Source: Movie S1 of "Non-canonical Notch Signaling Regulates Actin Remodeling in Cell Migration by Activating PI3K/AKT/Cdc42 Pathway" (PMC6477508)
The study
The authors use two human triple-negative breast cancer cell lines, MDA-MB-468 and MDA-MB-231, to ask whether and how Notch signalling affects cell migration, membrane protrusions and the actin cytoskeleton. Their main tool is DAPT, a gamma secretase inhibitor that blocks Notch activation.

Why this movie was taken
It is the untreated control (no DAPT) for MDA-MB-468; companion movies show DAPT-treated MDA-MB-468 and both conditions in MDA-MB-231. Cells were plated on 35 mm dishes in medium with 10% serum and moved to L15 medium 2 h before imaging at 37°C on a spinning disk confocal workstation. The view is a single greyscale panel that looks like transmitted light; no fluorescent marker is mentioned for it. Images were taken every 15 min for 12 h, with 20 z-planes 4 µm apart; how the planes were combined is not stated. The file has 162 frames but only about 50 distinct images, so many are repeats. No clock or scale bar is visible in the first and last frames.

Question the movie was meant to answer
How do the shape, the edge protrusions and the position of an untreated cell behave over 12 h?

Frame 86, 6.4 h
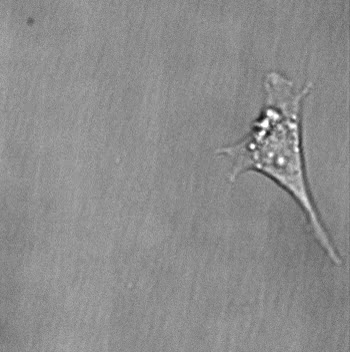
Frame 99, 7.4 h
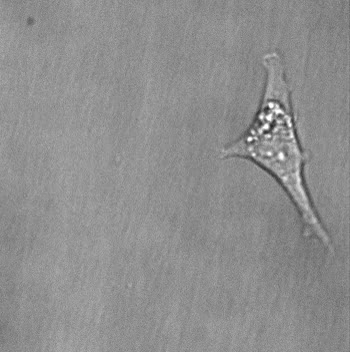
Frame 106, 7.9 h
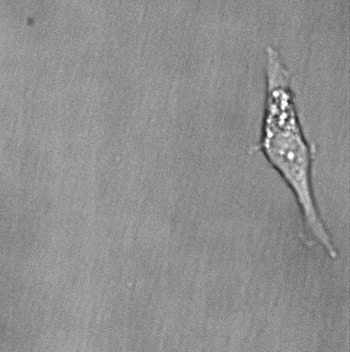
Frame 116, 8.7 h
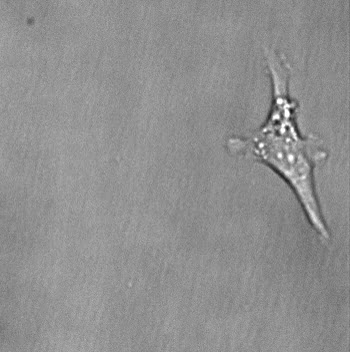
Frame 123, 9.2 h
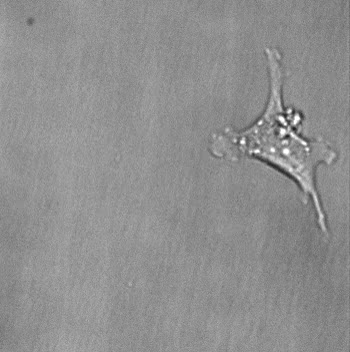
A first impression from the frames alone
Some tail withdrawals leave the body still, so tail shortening and body advance can uncouple. Seen: the tail tip drew in clearly between about 6.4 and 6.8 h, 7.2 and 7.4 h, and 8.5 and 8.7 h. The large rear granule barely moved forward each time and may have slipped slightly back at 8.7 h. At about 2.3 h and 11.8-12.0 h, rear loss or shortening did coincide with body advance. This qualifies the summary's statement that the largest body steps came when a rear anchor let go: shortening alone is not sufficient. Established: in many migrating cells, adhesions along a tail carry load and their release permits translocation. Inference: the mid-movie withdrawals were probably collapses of an unloaded distal tip, while load-bearing adhesions further up the shaft or in the lateral arms held. The stall may therefore reflect where load is carried rather than whether the tail retracts.

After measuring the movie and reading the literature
Tail end shortens while the cell body stays
In one crawling breast cancer cell, the visible end of the tail shortened three times while the cell body hardly moved forward, and each time it grew back partly or fully within 15 minutes; why the body stayed still was not tested.

What is not established comes first. No measurement here shows where the tail carried load, whether its tip stayed attached, or why the body stalled. The evidence is one cell, eight tail withdrawals, sampled every 15 min.

The observation itself holds. In 3 of 3 named events the visible tail tip drew in 14-18 px while the large granule, perhaps a nucleolus, moved forward no more than 0.7 px. Two further checks agree: a tip measure without eye seeds finds all three, and body texture moved no more than 1.7 px forward. The first is threshold-dependent and the second matches poorly in frame 89. Over the whole track, 4 of 8 withdrawals came with a granule step under 1 px and 4 came with 3.2-8.1 px. So tail shortening and body advance can separate, but do not always.

Each named shortening was followed by regrowth: fully in two events, about half in the third. I first read this as a tethered tip that therefore gives no forward step. That prediction failed. The withdrawal at frame 36 regrew by 80% yet came with the largest granule step, 8.1 px, and the one at frame 153 did not regrow although the granule stayed still.

The narrower account is that the body was in a stall unrelated to the visible tail end: between frames 89 and 116 the granule gained no ground overall at withdrawals or at the other steps. Earlier it had advanced while the tail held or lengthened.

Several results speak against certainty. The body outline moved 4-7 px forward at the events, though it is biased by lost tail area. The granule step one image later is slightly raised (3.6 against 2.2 px, p=0.08). At frame 83 the outer tail lost contrast with its tip still faintly visible, so part of the apparent shortening may be fading or lifting. A thread past the tip is visible by eye but failed a clear intensity test.

In the companion movies, the long-tailed MDA-MB-231 cell shows no clear event and another MDA-MB-231 cell shows one withdrawal accompanied by body displacement, both by eye. Figure 6 of the paper shows this cell only hourly and does not measure tails; Figures 1 and 7 do not bear on it. Trailing-end cycles with variable nuclear coupling are already published in glioma cells. This is an ordinary further example.

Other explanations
1) Local loss of contrast or lift of the outer tail out of the plane shown (about 25%). For: frame 83 shows exactly this, with the tip still faint by eye; faint threads in the event frames; z handling unstated. Against: sharpness near the granule is ordinary at the events (11.5, 10.9, 10.4; range 9.1-11.5), but that does not test the tail itself.
2) Reader's load partition, with adhesions up the shaft or in the lateral arms holding (about 15%). For: side feet on the shaft and, from about frame 113, lateral arms. Against: arms are small at frames 89-99. Needs adhesion label, force map and laser cut; none can be run here.
3) Delayed coupling (about 10%). For: lag +1 step 3.6 px, p=0.08; frame 93 +3.9 px. Against: frame 103 -2.1 px; body texture +2.6, 0.2, -0.2 px after the three events.
4) Granule moving independently of the body: body texture agrees within about 2 px at the three events, but its match is poor in frame 89, and the second-granule check was unreliable in several images.

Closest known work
Nearest opened: PMC3972233, glioma cells on adhesive lines. Same: protrusion-retraction cycles at the trailing end, and nucleus motion that is weakly (C6) or strongly (U87) coupled to cell motion. Differs: confined glioma cells; does not, in the passages read, score nuclear steps at individual tail withdrawals.
PMC10881163 (opened): mesenchymal tails retract abruptly, often passively on release of adhesions. Differs: keratinocyte study.
PMC7463699 (opened): lasting rear adhesions stabilise the tail; rear release is needed for translocation; FAK-depleted cells can protrude from the former tail. Differs: spreading fibroblasts.
PMC4079688 (not opened; search text): correction with the same coupling plots.
Left as new: only the event-by-event example in one unconfined MDA-MB-468 cell. A remembered study of nuclear advance without tail detachment was searched for and not found.

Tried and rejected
Repeated frames and stage drift as causes: excluded. Body outline: contrary result reported, but unreliable. Thread intensity: inconclusive. Reversal as a predictor of no body step: failed. Seed-free tip: confirms the three events but is threshold-dependent and exposes the frame 83 contrast artefact. Second granule as a check: wrong or missing neighbour in several images, so not used. S3 automatic pole tracking failed, S3 granule track went astray, S4 noisy; replaced by viewing every S3 image around the event and S4 images 2-49. Adhesion label, traction and laser cutting cannot be run. All 10 literature searches used.

